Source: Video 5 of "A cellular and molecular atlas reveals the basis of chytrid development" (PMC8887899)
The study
The authors combine volume electron microscopy, transcriptomics, lipid analysis and live imaging to describe the life stages of the chytrid fungus Rhizoclosmatium globosum (strain JEL800). The walled, sessile stage (thallus) has a cell body, which later makes zoospores, branching rhizoids, which attach and feed, and an apophysis, a bulbous swelling between the two.

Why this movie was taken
The function of the apophysis is poorly understood, so membranes were filmed live in and around it. Cells from a 24 h mixed culture, with no mutation or drug treatment described, were stained with 10 µM FM 1-43, a membrane dye used here to show endomembrane. Widefield imaging, 63× oil objective. Left: DIC (transmitted light); centre: FM 1-43 fluorescence (grey); right: overlay, with the dye in yellow. Methods give one image every 30 s for 30 min; the printed clock (MM:SS) runs from 00:00 to 30:00. Scale bar 10 µm. The structures are not labelled in the first and last frames.

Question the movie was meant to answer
Where is the membrane dye in the rhizoids, apophysis and cell body, and does its distribution change over time?

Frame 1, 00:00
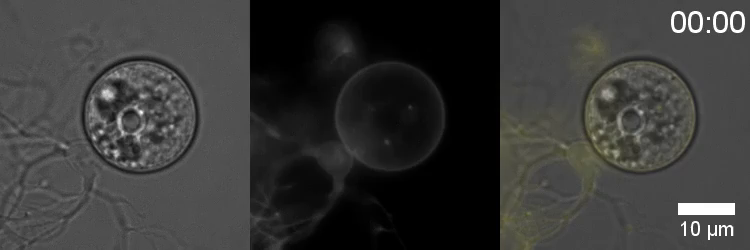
This chytrid thallus is a single walled cell divided into regions with different jobs: branching rhizoids that anchor and feed, a cell body that grows and later cleaves into zoospores, and the apophysis, a swelling through which the rhizoids join the cell body. Anything passing between feeding and reproductive regions probably has to cross that junction, so the apophysis could be a simple conduit or a site where membrane traffic is sorted. The study's electron-microscopy reconstruction of another apophysis shows it packed with endomembrane reaching toward the neck and a rhizoid base.

FM 1-43 tests this because it fluoresces once inserted in membrane. In other cells it enters the outer leaflet of the plasma membrane and moves inward mainly by endocytosis, so its spread can report internalised membrane.

At the start, the dye outlines the roughly 20 µm cell body, consistent with plasma membrane beneath the wall. The apophysis and its rhizoids are already labelled, and the cytoplasm facing the apophysis appears two to three times brighter than the dim far side, so loading is already regional. Blur from the apophysis is unlikely to explain this, because its glow falls much lower at the same distance outside the cell. A couple of puncta may be early endosomes, although in other fungi plasma-membrane infoldings can look alike (PMC9781077). The apophysis glow is diffuse, so surface and internal membrane cannot be separated. DIC shows crowded granules and round inclusions, probably including lipid and vacuoles, but no obvious zoospore cleavage.

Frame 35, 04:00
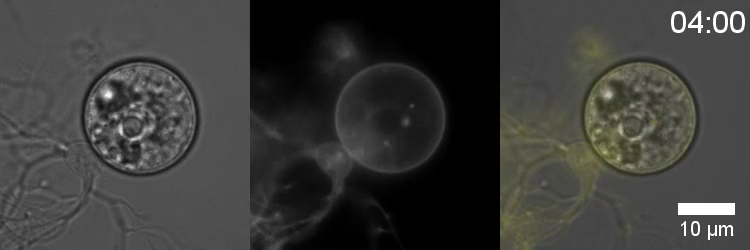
The thallus is accumulating dye-labelled internal membrane, and the apophysis is one of the first places it concentrates. Its even glow gives way by about 01:30 to a bright focus inside the swelling, near the cell-body junction, which extends into a patchy streak by 04:00. Surface staining alone would not readily produce that, so endosomes or other endomembrane are probably collecting there.

In the cell body, a third, larger spot grows from a faint patch into the brightest punctum, while the original two stay almost in place. Endosome fusion, or continued delivery to one compartment, would explain this, although the spot also sharpens, so movement into focus may contribute.

The cytoplasm beside the apophysis gains more signal than the far side, but both roughly double, so uptake is adding to a gradient that was already there. Membrane could be crossing the junction or entering by local endocytosis. Nothing is seen crossing, and small carriers could cross between images taken 30 s apart. The cell-body outline also brightens by nearly half, so continuing dye uptake contributes to the overall rise.

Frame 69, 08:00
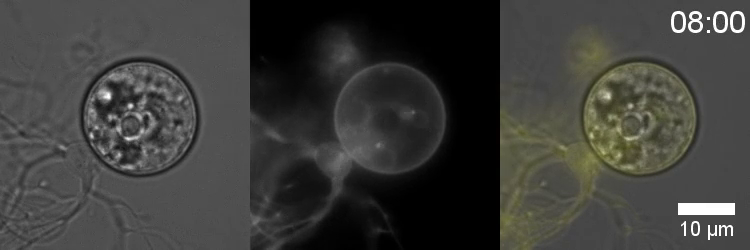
The cell body is remodelling its labelled endomembrane while dye keeps building up around the apophysis. The large punctum that dominated at 04:00 spreads and dims by 05:00, then converges with the small one above it until, by 08:00, the pair forms a short bright streak. Docking or fusion of endosomal compartments would fit, but overlap at different depths would look the same. The dimming makes movement through focus a likelier part of its earlier growth than I suggested.

The third punctum, nearer the apophysis, shifts about 1.5 µm toward the apophysis side and becomes more prominent. That slow displacement could be transport of an endosome or drift of the crowded cytoplasm around it. Beside it, and next to the streak, faint curved rims emerge, probably vacuole or other inclusion membranes now receiving dye. A dark area near the cell's centre stands out from its brightening surroundings, showing that dye is not filling the cell evenly.

The apophysis grows brighter and patchier toward the junction, as does the adjoining cytoplasm. This strengthens the case for endomembrane gathering at this end, but still shows no carriers crossing.

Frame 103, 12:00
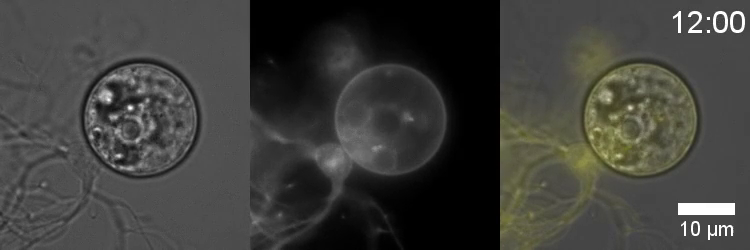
The thallus keeps loading dye into endomembrane, most strongly in the apophysis and the cytoplasm beside it. Between 08:00 and 12:00 the brightest membrane in the apophysis shifts about 2 µm from near the junction to the middle of the swelling, leaving dimmer margins. This favours mobile internal membrane over surface staining. The two sides of the cell body both brighten, and the apophysis side stays roughly two and a half times brighter than the far side, so uptake is scaling an existing gradient. No carriers are seen crossing.

This brightening reveals large round bodies that take up less dye than the cytoplasm around them. Two now have clearer rims, one near the apophysis and one further along that side, while the central area stays dark. Vacuoles with slowly labelled membranes are likely, but nuclei or lipid bodies remain possible.

The punctum nearest the apophysis repeatedly lengthens and compacts, then looks two-lobed at 12:00. The former streak becomes an irregular cluster. Both are probably groups of small endosomes jostling together, which weakens the case for completed fusion. A slightly sharper focus at 12:00 may exaggerate this fine structure.

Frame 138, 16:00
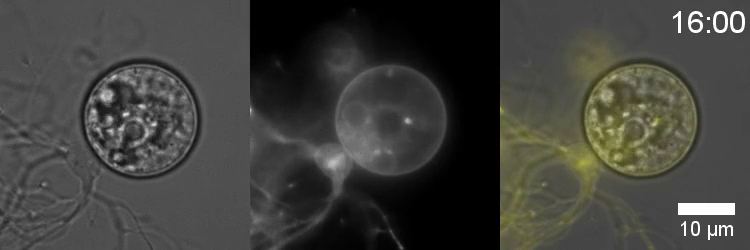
The thallus is still concentrating labelled endomembrane in the apophysis while compartments in the cell body separate and regroup. The two-lobed punctum nearest the apophysis compacts around 13:00, stretches by 14:00, then resolves into two spots that remain apart at 16:00 beside a round, dye-poor body. This supports my reading of a group of small endosomes rather than one fused compartment, although division of a single compartment is also possible. The cluster beside the dark central area does the opposite, tightening into one bright point by 15:00. Tethering or fusion could do this, as could stacking in depth.

Inside the apophysis, the bright mass changes shape between frames and ends larger and brighter, suggesting mobile internal membrane that is being rearranged as it accumulates. A smaller second patch shows at the mouth of the upper rhizoid from about 13:00. The adjoining cell-body cytoplasm stays bright and mottled, probably from many unresolved small membranes, while the far side remains dimmer. The central area is darker than its immediate surroundings but brightens along with them, so blurred light from other depths, or slow dye entry, cannot be excluded. No carriers are seen crossing the junction.

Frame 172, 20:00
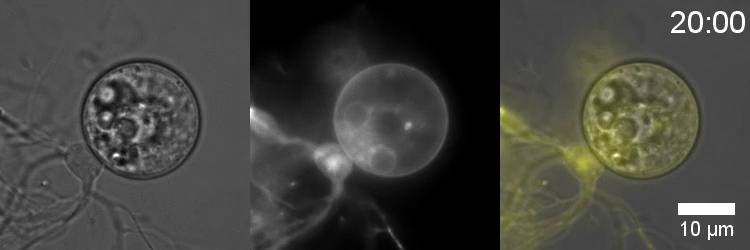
The vacuole-like body nearest the apophysis now has a labelled rim, as expected if endocytosed dye is reaching a vacuole. In yeast and filamentous fungi, related FM dyes pass through endosomes to vacuole membranes, in about 15 minutes in one Aspergillus study (PMC9781077). Of the two spots against this body, the farther one flattens along the rim and fades by about 19:00-19:30. The one nearer the apophysis persists as a less compact patch at 20:00. Fusion of the first with the vacuole would fit, but its disappearance is the only evidence. DIC shows a focus shift that sharpens the apophysis wall, so it could have left focus, and a better view of the rim may contribute. The central dye-poor area persists.

The apophysis reorganises again: its membrane mass spreads around 18:00, then by 20:00 forms a bright core, while the patch already present at the mouth of the upper rhizoid brightens, with a darker band between. Internal membrane is probably shifting among compartments.

That rhizoid brightens and narrows into a distinct thick strand farther out, mostly by 18:00. Because the sharpening accompanies the focus shift, movement into focus is the likelier cause, though local membrane build-up is possible. No packets are seen travelling toward the apophysis.

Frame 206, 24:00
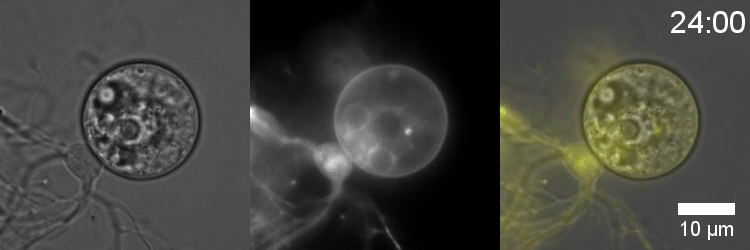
The thallus has loaded most of its endomembrane by now and is mainly rearranging it, with little further overall brightening. In the apophysis, the patch at the mouth of the upper rhizoid dims between about 20:30 and 22:00, and the contrast with the darker band beside it nearly disappears. The core broadens into a granular mass by 24:00, when the band is visible again. The separation is therefore probably a changing arrangement of mobile membranes rather than a stable unlabelled compartment.

In the cell body, the spot that stayed against the vacuole-like body nearest the apophysis lengthens along its edge and becomes a larger irregular patch by 24:00. Its persistence fits endosomes held or clustered at the vacuole without rapid merging. The rim of that body becomes somewhat brighter relative to its interior by 22:00, especially away from the apophysis, consistent with slow dye delivery to its membrane, although focus could also sharpen it.

The compact spot beside the dark central area persists, and that area remains darker than its immediate surroundings. The apophysis-side cytoplasm grows patchier, but no carriers are seen crossing.

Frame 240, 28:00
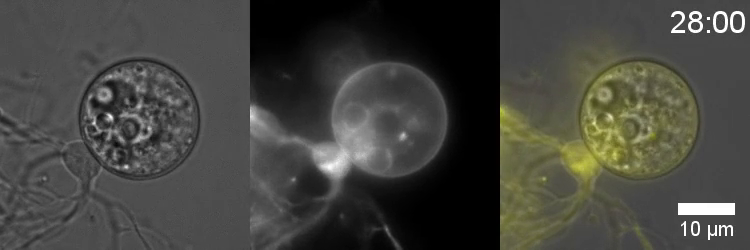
The apophysis is still gathering and rearranging endomembrane while labelling across most of the cell body has levelled off: the swelling brightens by about 17% from 24:00 to 28:00 while the far cytoplasm hardly changes. Its broad mass condenses into a band by 24:30. By 25:30 a bright focus lies against the wall between the two rhizoid bases, nearer the lower one, and a second arm reaches toward the cell-body junction. By 28:00 this stretch is brighter at the junction. Such reshaping within minutes fits mobile endosomes or vacuole membranes, perhaps moved by the cytoskeleton. The bright bridge suggests continuity with the cell body, but blur could span the neck and no carriers are seen crossing.

In the cell body, the patch against the vacuole-like body loses its separate outline after 26:00, while labelled membrane between that body and the junction becomes more prominent by 27:00. The compact spot beside the dye-poor centre shifts about 1.7 µm between 25:30 and 26:00 and looks lobed afterwards. A fainter rounded patch, roughly 3 µm across, emerges beside it. An endosome group moving in one step would fit, but crisper inclusion edges in DIC indicate a focal change that may contribute.

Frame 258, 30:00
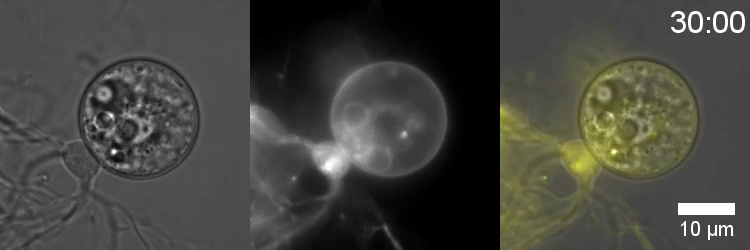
The apophysis ends the movie as the thallus's strongest concentration of labelled endomembrane, and that membrane is still moving. Its core brightens and becomes more compact from 29:00, while the stretch toward the cell-body junction dims only slightly and stays brighter than at 24:00. Membrane has therefore been redistributed without clearly withdrawing from the junction, so continuity with the cell body remains possible but unproven.

The lobed spot beside the dye-poor centre becomes somewhat more compact and its faint lower neighbour fades, consistent with endosomes regrouping or shifting focus, while the rounded faint patch persists. Near the vacuole-like body by the apophysis, a refractile granule brightens again in DIC from 29:30, close to where one was conspicuous around 20:00 and 25:00-26:00. It has no matching compact FM 1-43 punctum and is probably a lipid-rich or other dense inclusion moving in and out of focus.

Over 30 minutes, the apophysis and adjoining cytoplasm each brightened about fourfold, the far cytoplasm by a similar proportion, and the cell-body outline only about twofold. Dye therefore moved inward throughout the cell, while the apophysis kept the highest signal and repeatedly rearranged its membrane. This supports mobile endomembrane in the apophysis. Which way membrane travels, and whether it crosses the junction, remains unresolved.

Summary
This chytrid thallus is one walled cell whose feeding rhizoids join the reproductive cell body through the apophysis. FM 1-43 labels surface membrane and, in other cells, moves inward mainly by endocytosis. At 00:00 it outlined the cell body, marked a few internal puncta, and already labelled rhizoids, apophysis and the cytoplasm facing it. By 01:30 a bright focus formed inside the apophysis near the junction, and by 12:00 the brightest membrane lay in the middle of the swelling. Over 30 minutes the apophysis, adjoining cytoplasm and far cytoplasm each brightened four- to fivefold, but the outline only about twofold, consistent with dye moving inward. Round, probably vacuolar bodies gained labelled rims, clear by 20:00-24:00. Puncta, probably endosomes, clustered, separated and regrouped, while a central area stayed darker than its immediate surroundings. Most cell-body labelling levelled off by about 24:00, but apophysis membrane kept accumulating and rearranging: core plus second patch at 20:00, broad at 24:00, stretched toward the junction from 25:30, more compact by 30:00. No zoospore cleavage was evident.

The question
Partly answered. Location is fairly clear: FM 1-43 labels rhizoids, the apophysis, and the cell body's outline, cytoplasm, puncta and inclusion rims, and is strongest in the apophysis core. Distribution does change: compare 00:00 with 16:00 for interior loading, 24:00 for labelled rims, and 20:00, 24:00, 28:00 and 30:00 for rearrangement within the apophysis. The contrast between the two sides of the cell body was present from the start and stayed at roughly two to three times. This fits the study's electron-microscopy reconstruction of another apophysis, packed with endomembrane. Continued dye uptake explains much of the brightening. Focus shifts, widefield blur and slight saturation of the brightest core late in the movie limit comparisons. No carriers were seen crossing the junction, but images 30 s apart could miss them, so this is weak evidence against crossing. The movie does not show the direction of traffic or whether the apophysis sorts membrane. Some puncta could be plasma-membrane infoldings, which mimic endosomes in other fungi (PMC9781077). It follows one thallus.

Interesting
1. The cell body looks polarised from 00:00: brighter cytoplasm, and later rimmed round bodies, lie toward the apophysis. Membrane supply or endocytosis may be concentrated there. Fairly sure of the pattern, because apophysis blur outside the cell is much weaker at the same distance; unsure of the cause. Test with confocal stacks, a vacuole dye, and photobleaching either the apophysis or the adjoining cytoplasm.

2. A round central area, about 4 µm across, stays darker than its immediate surroundings for 30 minutes, yet brightens with them and is about as bright as the far cytoplasm. It could be a nucleus, a lipid body, or a vacuole that endocytic traffic does not reach. Confident that the dark area persists, unsure of its identity or whether it truly excludes dye. A ringed body in DIC lies about 2 µm away, so the match is uncertain. Co-stain with DNA and neutral-lipid dyes, or use correlative electron microscopy.

3. The cell body's dye outline widens by about 5% in diameter between 00:00 and 30:00, much of it at 16:30-19:00 and 26:00-30:00. The thallus may be growing or swelling while membrane is delivered to its surface. Low confidence, because the first step coincides with a focus shift and the DIC edge does not follow the dye outline in the last minutes. Measure volume from z-stacks in many thalli, with and without osmotic support or trafficking inhibitors.

